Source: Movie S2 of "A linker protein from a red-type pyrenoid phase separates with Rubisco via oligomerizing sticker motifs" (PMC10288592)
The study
The authors examine PYCO1, a repeat protein from the diatom Phaeodactylum tricornutum, and its relation to the CO2-fixing enzyme Rubisco. The pyrenoid is the chloroplast compartment that holds Rubisco. Besides work in algae, they study purified proteins in the test tube with microscopy, sedimentation and binding assays.

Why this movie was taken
It is part of the basic description of PYCO1 on its own, without Rubisco. There are no cells in the frames. Recombinant PYCO1 made in E. coli (8.6 µM, of which 5% is PYCO1 fused to the green fluorescent protein mEGFP) was prepared in 20 mM Tris-HCl pH 8.0 with 150 mM NaCl, in a 5 µL volume. The paper calls the bodies that PYCO1 forms condensates. A single panel merges DIC (grey, transmitted light) with the GFP channel (green, tagged PYCO1). A printed clock runs from 0 to 436 sec in the usable frames. Scale bar 10 µm.

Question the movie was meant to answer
How do the PYCO1 bodies behave over several minutes, and what does this suggest about their material state?

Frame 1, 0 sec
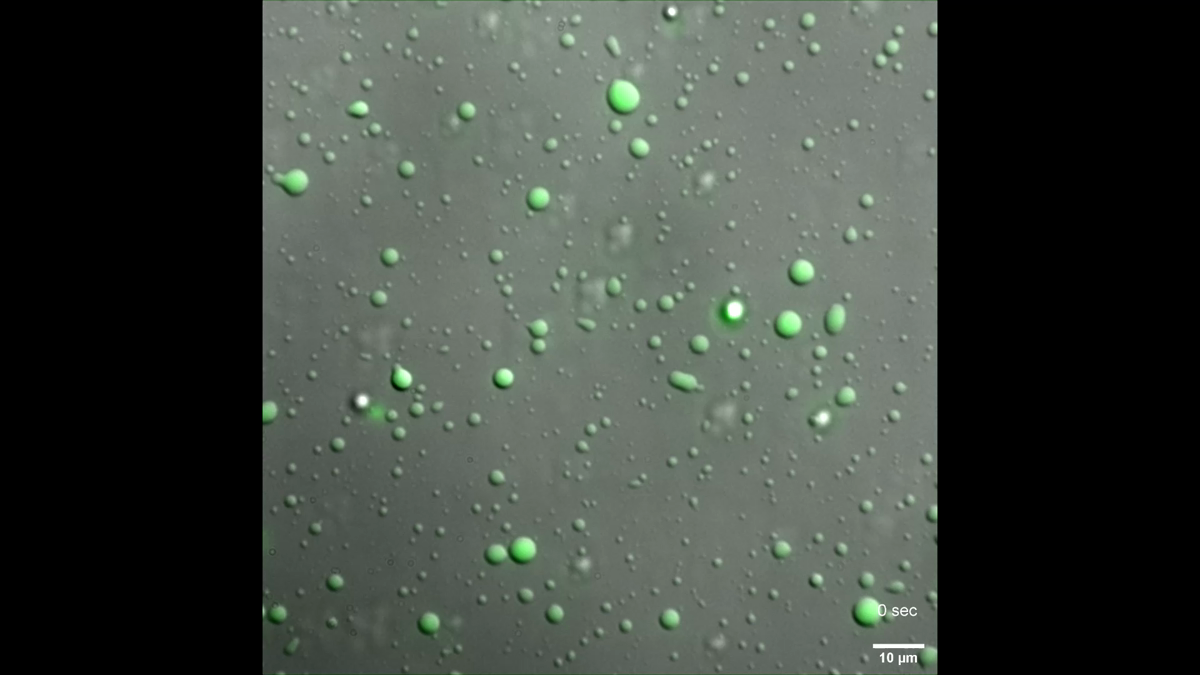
PYCO1 has demixed from the buffer without Rubisco, so self-association alone is enough to form condensates here. PYCO1 is a repeat protein, and its repeated motifs probably act as stickers whose many weak contacts hold a dense phase together. In the diatom, that phase would have to organise Rubisco within the pyrenoid while still letting molecules move; in the green alga Chlamydomonas, the repeat protein EPYC1 does a comparable job by binding Rubisco. The 5% PYCO1-mEGFP acts as a tracer, and its concentration inside bodies that also stand out in DIC marks them as protein-rich.

The system has already coarsened unevenly: numerous condensates of about a micron or less lie among a few reaching roughly 6 µm. The larger ones look brighter at least partly because they are thicker, so this need not mean denser protein. Most are round, as surface tension would make a liquid, but some are oval, teardrop-shaped or carry a small bud. These are probably fusions still relaxing, though adhesion to the glass or a stiff, gel-like interior could also hold such shapes. Blurred bodies are probably condensates above the focal plane, still settling. The test is whether touching condensates merge and round up, and how fast.

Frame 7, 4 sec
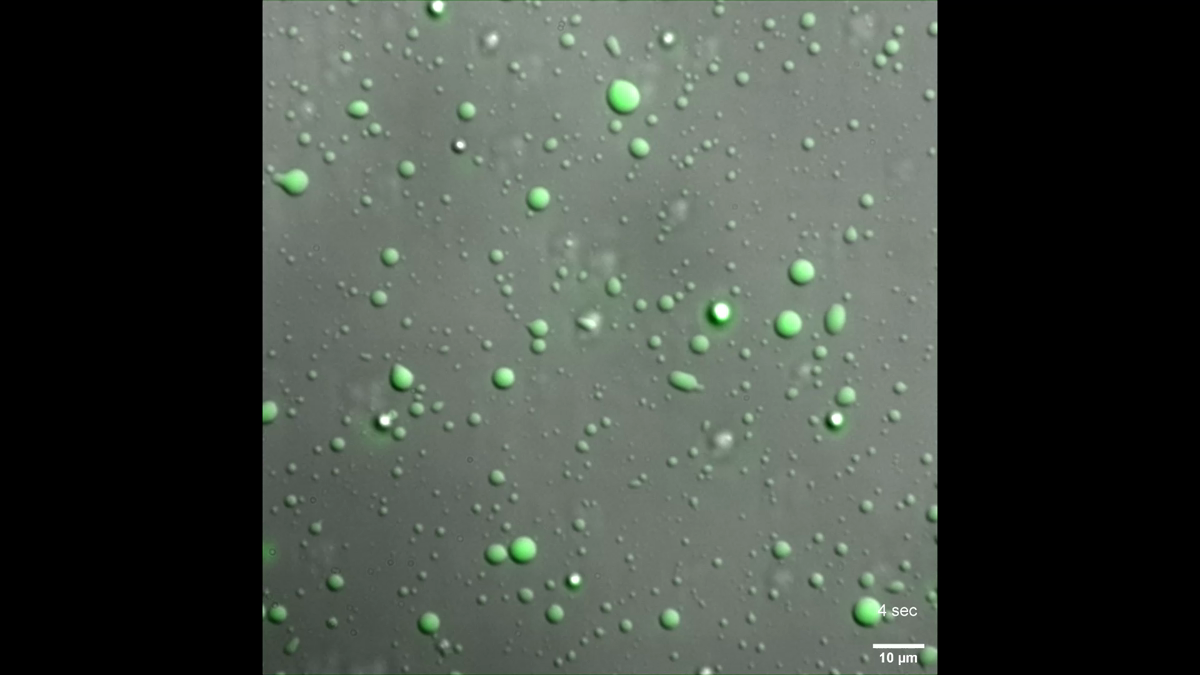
At least some PYCO1 condensates behave as liquids, because newly joined bodies are flowing together within seconds. The budded condensate left of centre has drawn its bud into a broad, blunt teardrop, and the pointed one near the upper left has smoothed to an oval. Surface tension is probably pulling the necks in while PYCO1's weak contacts break and re-form fast enough to let the protein flow.

Relaxation is uneven. The capsule-shaped condensate has smoothed its outline but keeps a thin tail, while the tailed body at the far left and the large oval one barely change. Adhesion to the glass probably pins these, though a slower-flowing interior would look similar. The close pair near the bottom has not merged.

Condensates still above the glass drift by up to several microns, and some come into sharper focus, which supports settling. Those already down stay put, so new encounters probably come mostly from arrivals from above.

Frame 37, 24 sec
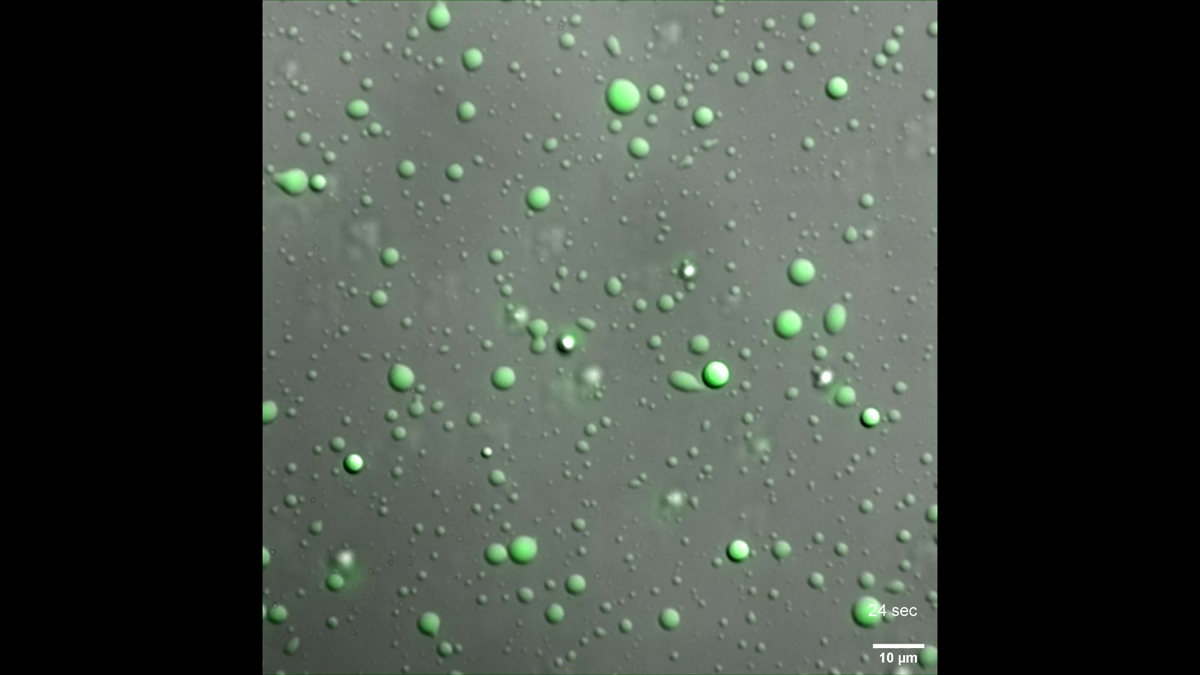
PYCO1's dense phase is raining onto the glass: at least a dozen condensates that were blurred or absent at 4 sec are now sharp and nearly all round, as expected for droplets denser than buffer. The large one that drifted about 12 µm to lie beside the capsule-shaped condensate overlapped a settled neighbour on the way without joining it, probably because it was still above it. Landed condensates soon lose their hard bright look and broaden within seconds, which suggests wetting of the glass, though coming into focus contributes.

Liquid-like merging continues. The teardrop left of centre is now almost round, and the capsule's tail has been drawn into a taper. The stacked pair left of centre now shares a neck, and a settled condensate near the bottom left has taken in the tiny neighbour at its edge, which leaves a point there. The large close pair near the bottom still has not merged, and the large oval is unchanged, so proximity alone does not ensure fusion, and pinning or slow flow still limits rounding.

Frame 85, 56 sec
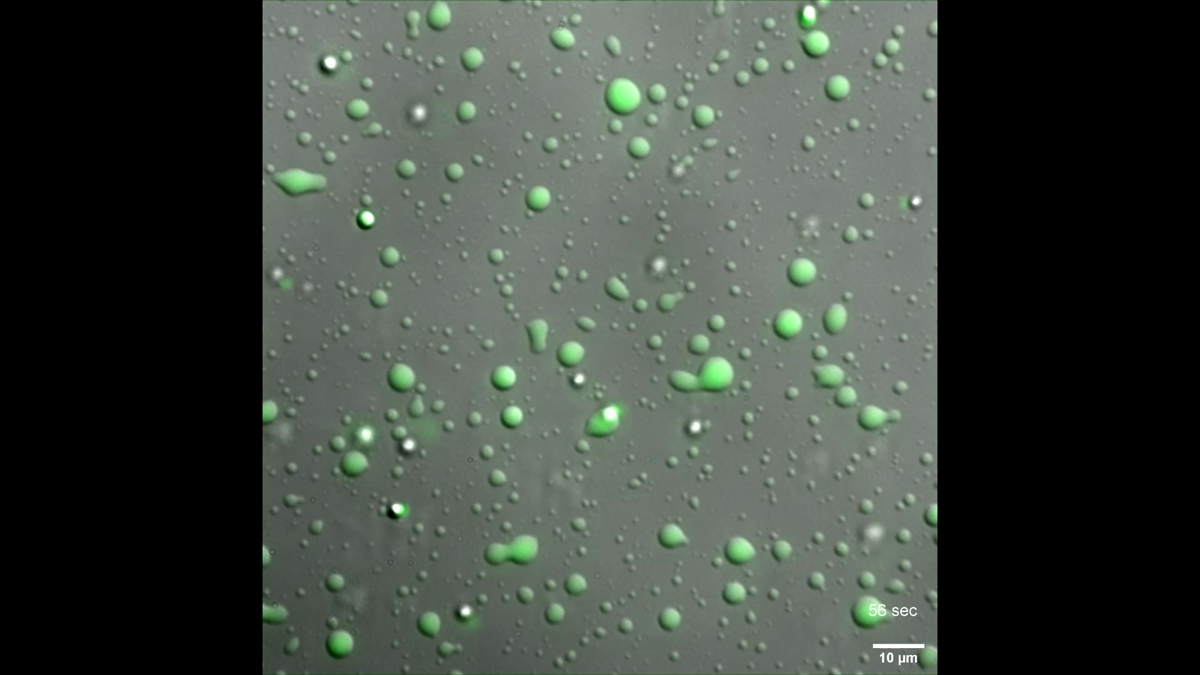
PYCO1's condensates are now growing by coalescence, and pairs that had stalled have merged. The large close pair near the bottom kept a narrowing gap until about 40 sec, opened a neck by 44 sec and had a broad one by 56 sec, so these droplets were delayed rather than unable to fuse. The delay was probably the time needed to spread over the glass and touch, or to drain the buffer film between them. The capsule has joined its large neighbour, and the far-left teardrop has absorbed the condensate beside it.

Once open, necks widen within seconds, but the merged bodies round up slowly: the far-left one joined by about 32 sec and is still a spindle, while the stacked pair is a smooth wedge. This fits a viscous liquid whose edges are pinned to the glass; viscosity and pinning cannot be separated here.

Large condensates still land and broaden, some stretching toward or merging with small settled neighbours. Isolated small condensates show no obvious shrinkage, so exchange of protein through the buffer probably contributes little to growth.

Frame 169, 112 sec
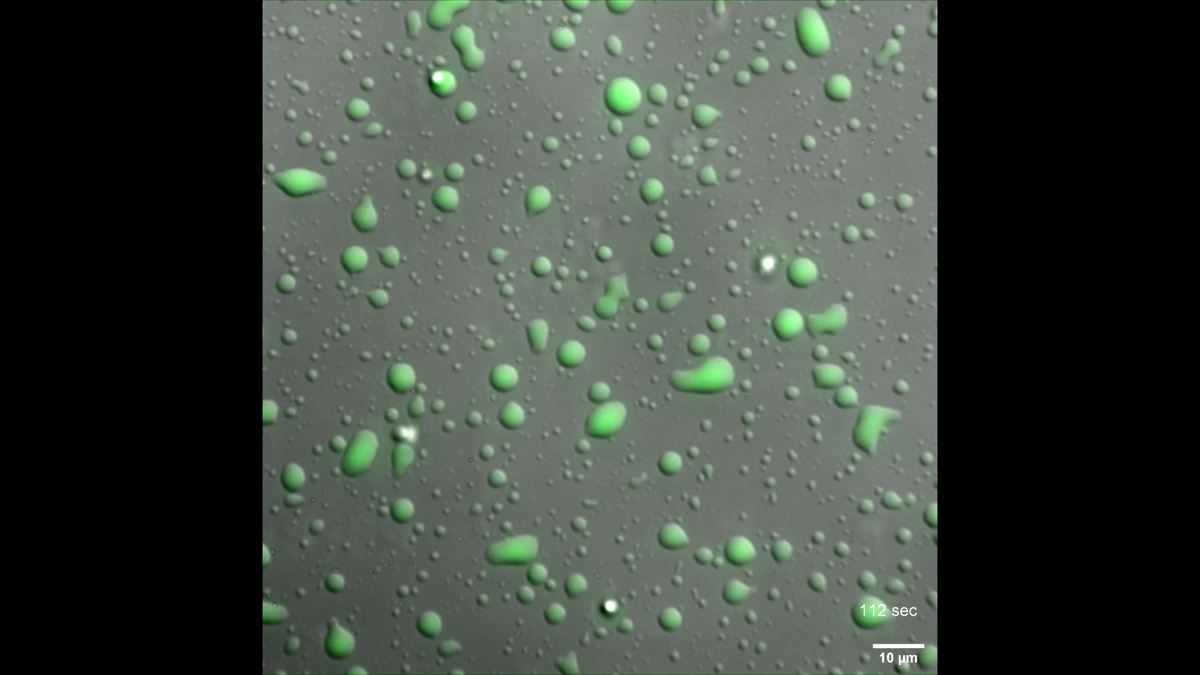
PYCO1 still flows quickly, but the glass increasingly dictates the final shapes. A condensate landing against its neighbour near the upper right formed a neck by 64 sec and a smooth capsule by 84 sec, and a lower-left pair merged about as fast. The dense phase therefore shows no clear hardening yet.

Rounding then stalls. The stacked pair's wedge is nearly unchanged. The far-left spindle took in a droplet that came down on it at about 100–104 sec, which raised its PYCO1-mEGFP signal by roughly a fifth; it has filled out in the middle while both its tips stayed in place. On the right, a budded condensate that took in an arrival around 92–100 sec is now a notched, three-cornered body. Fast neck filling with fixed corners shifts the balance toward edges pinned to the glass rather than a stiff interior, though local gelling is not excluded. Isolated settled condensates keep widening since 56 sec while their total signal changes little, so slow spreading over the glass continues, and several have grown points, probably by spreading into small anchored neighbours.

Contact still decides fusion: a droplet landing between the right-hand oval and a large round neighbour merged only with the oval. Fewer condensates remain suspended, about 10 per frame or fewer against some 17 in the first minute, so the supply from above is running down.

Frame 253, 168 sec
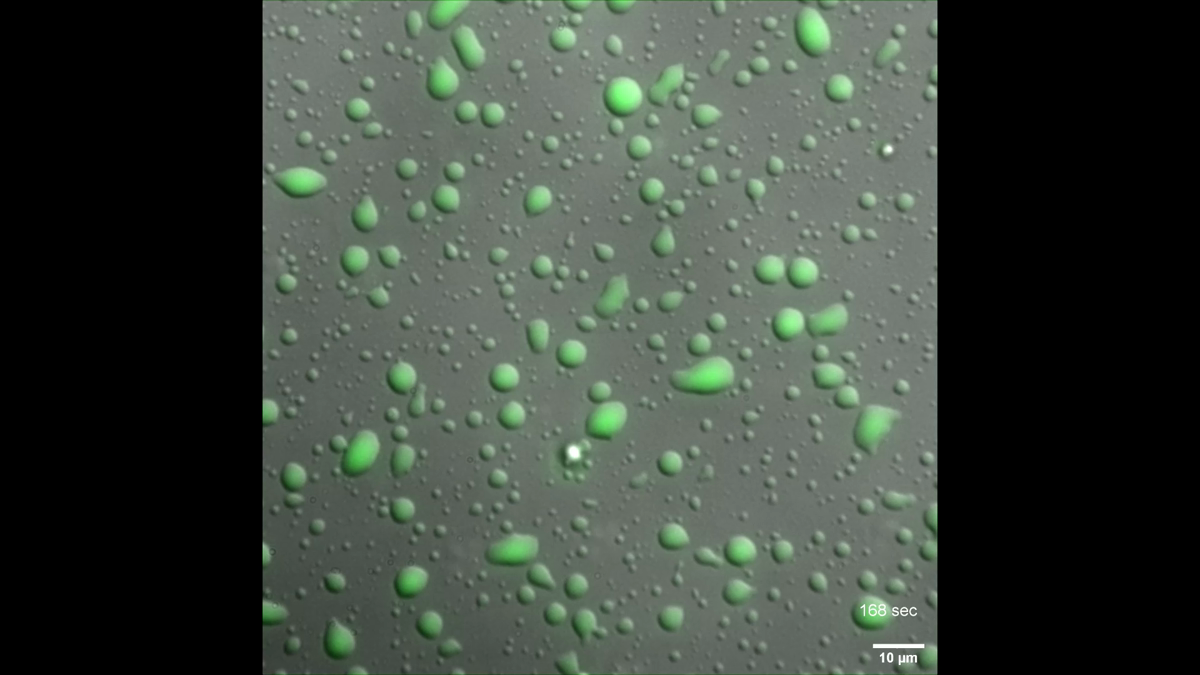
PYCO1's dense phase still flows at nearly three minutes, and it advances over bare glass more readily than it retreats. The three-cornered body on the right has filled its notch, the hourglass-shaped pair near the upper left has become a capsule, and the central joined condensates have lost much of their waist, yet the corners and the far-left spindle's tips persist. Surface tension probably pushes protein into the hollows, while adhesion keeps the contact line from receding. A stiff interior should slow both movements, so pinning is now the better explanation.

One large condensate travelled almost 30 µm, passing over or beside settled ones without fusing, then landed near the lower left by 156 sec and spread into a smooth oval. An arrival at 156 sec beside the bright round condensate near the top joined small neighbours within about 12 sec, whereas the pair side by side on the right since 120 sec remains separate.

About ten new condensates settled, but only about a third as many droplets are now in suspension as in the first minute, so the supply from above has thinned without stopping.

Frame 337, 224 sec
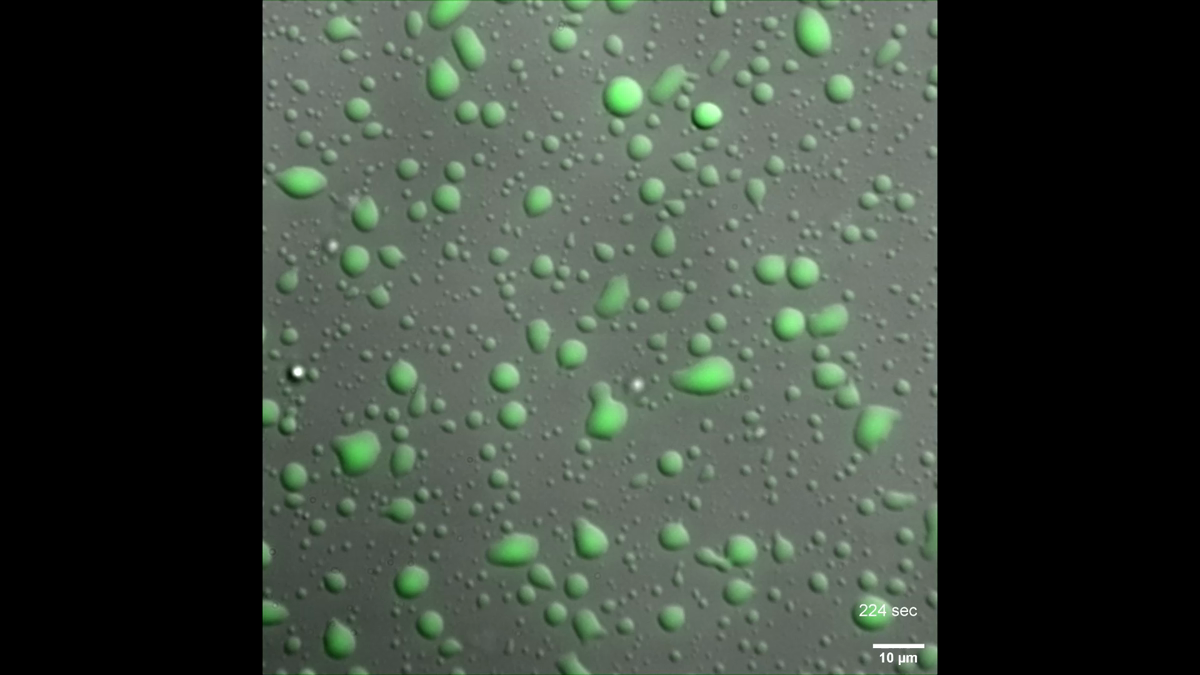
PYCO1's condensates are still liquid enough at 224 sec to spread and fuse within seconds of landing. One that had drifted about 17 µm reached the glass beside the merged large pair near the bottom at 196 sec, and by 204 sec it had flattened, widened and joined a small neighbour into a teardrop. This speed argues against substantial hardening of newly landed droplets.

Long-settled condensates can also fuse. The large oval below the centre extended a point toward its small round neighbour by 204 sec, and a neck had opened by 212 sec with no arrival visible between them. The capsule formed by the merged lower-left pair similarly took in a small neighbour by 184 sec. Slow creep of the wetting edge, or rupture of the last buffer film, probably sets this delay, so encounters do not depend only on supply from above.

The side-by-side pair on the right remains separate after about 100 seconds, and the far-left spindle keeps its tips, as pinning predicts. Near the top, a bright droplet has just come down over a pointed condensate; whether they have fused cannot be seen.

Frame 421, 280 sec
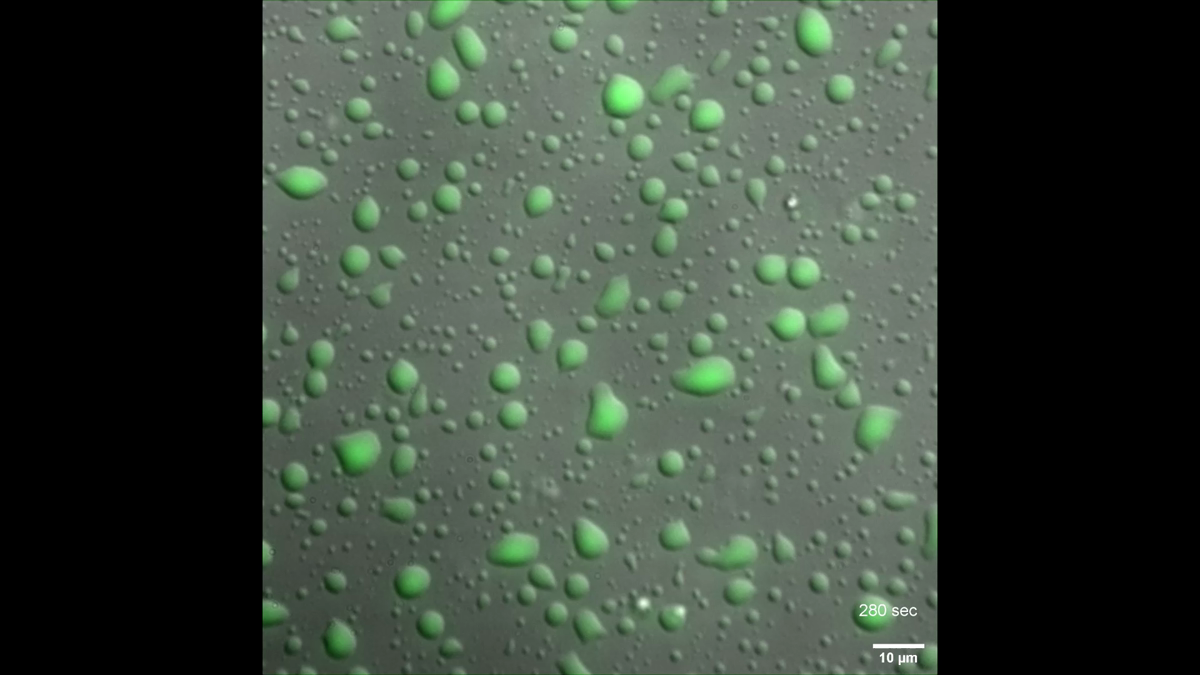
PYCO1's dense phase still fuses quickly at nearly five minutes, with no sign of general hardening. On the right, a droplet came down against a settled condensate at about 252 sec; by 260 sec they were one bent body, and by 280 sec a tapered drop. The bright droplet near the top flattened by 232 sec into a single smooth outline, so it has probably merged with the pointed condensate beneath it.

Older material also flows, but the glass slows its reshaping: the narrow neck below the centre has filled into a tapered shoulder over about a minute, yet its tip has hardly retreated. The far-left spindle keeps both tips, as pinning predicts.

Touching still does not guarantee fusion. At the left, a droplet that landed at about 252 sec above a freshly settled teardrop has spread against it, but a waist remains and the two look distinct. Since both are recent arrivals, a trapped buffer film is a likelier barrier than ageing. The side-by-side pair on the right remains apart after about 160 seconds.

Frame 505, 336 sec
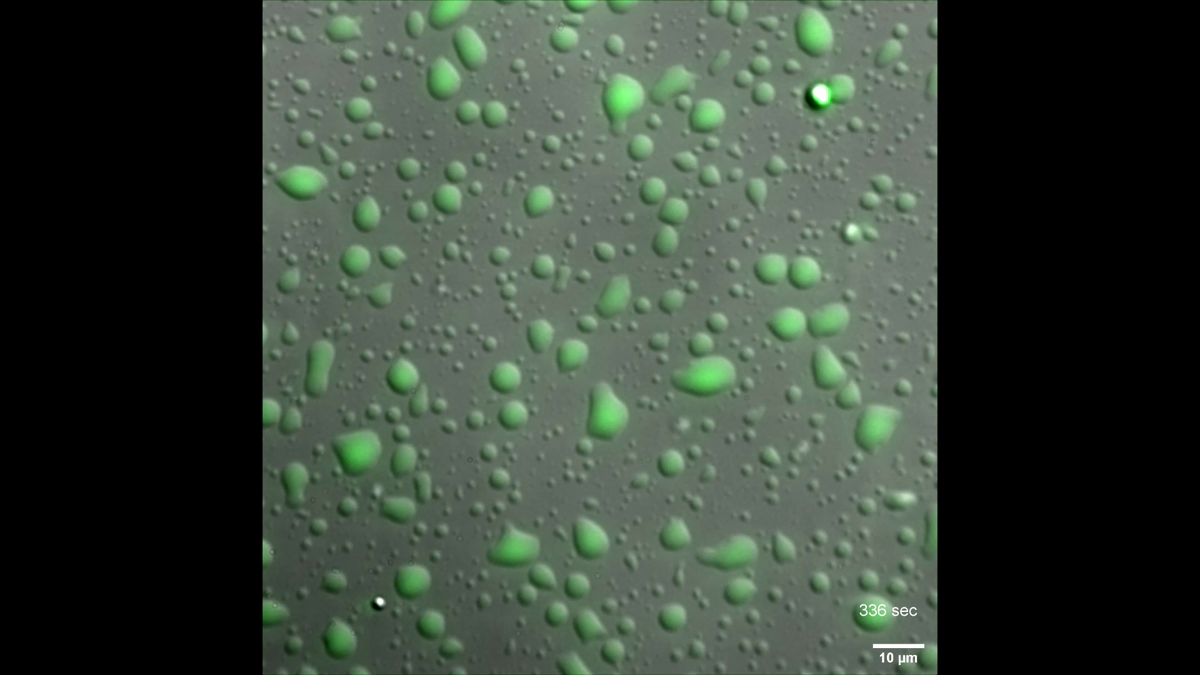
PYCO1's dense phase still coalesces at 336 sec, including between condensates that had been touching without fusing. The left-hand pair that kept its waist after landing opened a neck by 296 sec, was still a dumbbell at 308 sec, became a rod by about 320–328 sec and has barely shortened. A long wait followed by steady filling supports a temporary barrier at the interface, probably a buffer film, rather than hardened protein; the stalled shortening again fits edges held by the glass.

Settled condensates are also taking in small neighbours. By 308 sec, the bright one near the top and a round one at the lower left had each joined the small body below it. Both retain necks nearly 30 seconds later, so reshaping is slow here; pinning and the flatness of settled bodies probably contribute, but slower flow in older material cannot be excluded.

Most isolated condensates and the spindle are unchanged, and the right-hand pair remains apart after about 215 seconds. A bright droplet now overlaps a settled condensate at the upper right, but fusion is not yet visible.

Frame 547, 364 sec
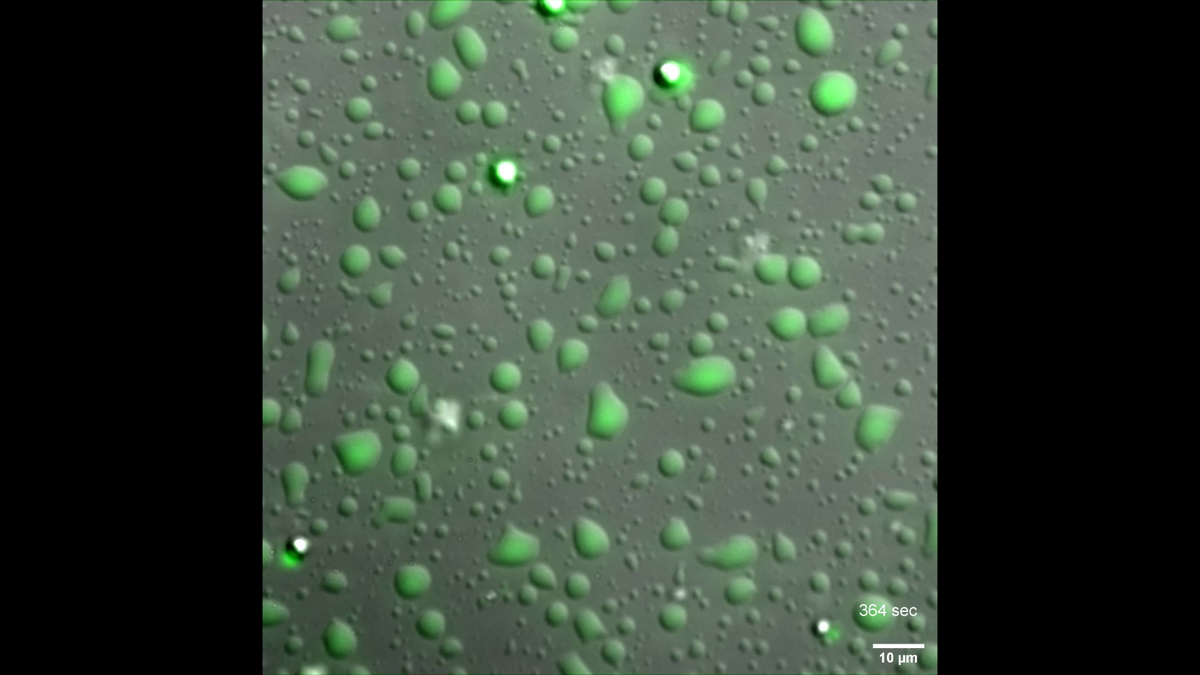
PYCO1's dense phase can still fuse and become nearly round after almost six minutes. At the upper right, the droplet overlapping a settled condensate had become one bright oval with it by 340 sec. Over roughly the next 12 seconds its short side widened by about a tenth while its long side of about 9 µm barely changed, and it is now only slightly oval. It therefore rounded mainly by spreading sideways, not by pulling its ends in, which again suits a liquid whose edges advance over the glass but hardly retreat. The newcomer probably spread beyond its smaller partner's edge, whereas the spindle and rod began long and thin and have kept their ends.

Smaller condensates merge too. A droplet landing left of centre at 340 sec became a smooth lens within about 8 seconds, while a small pair on the right stayed separate until about 352 sec and had joined by 360.

Supply from above has picked up again, with several large bright or blurred droplets still suspended or just arriving. One near the top overlaps a pointed condensate, but fusion is not yet visible. The right-hand pair remains apart.

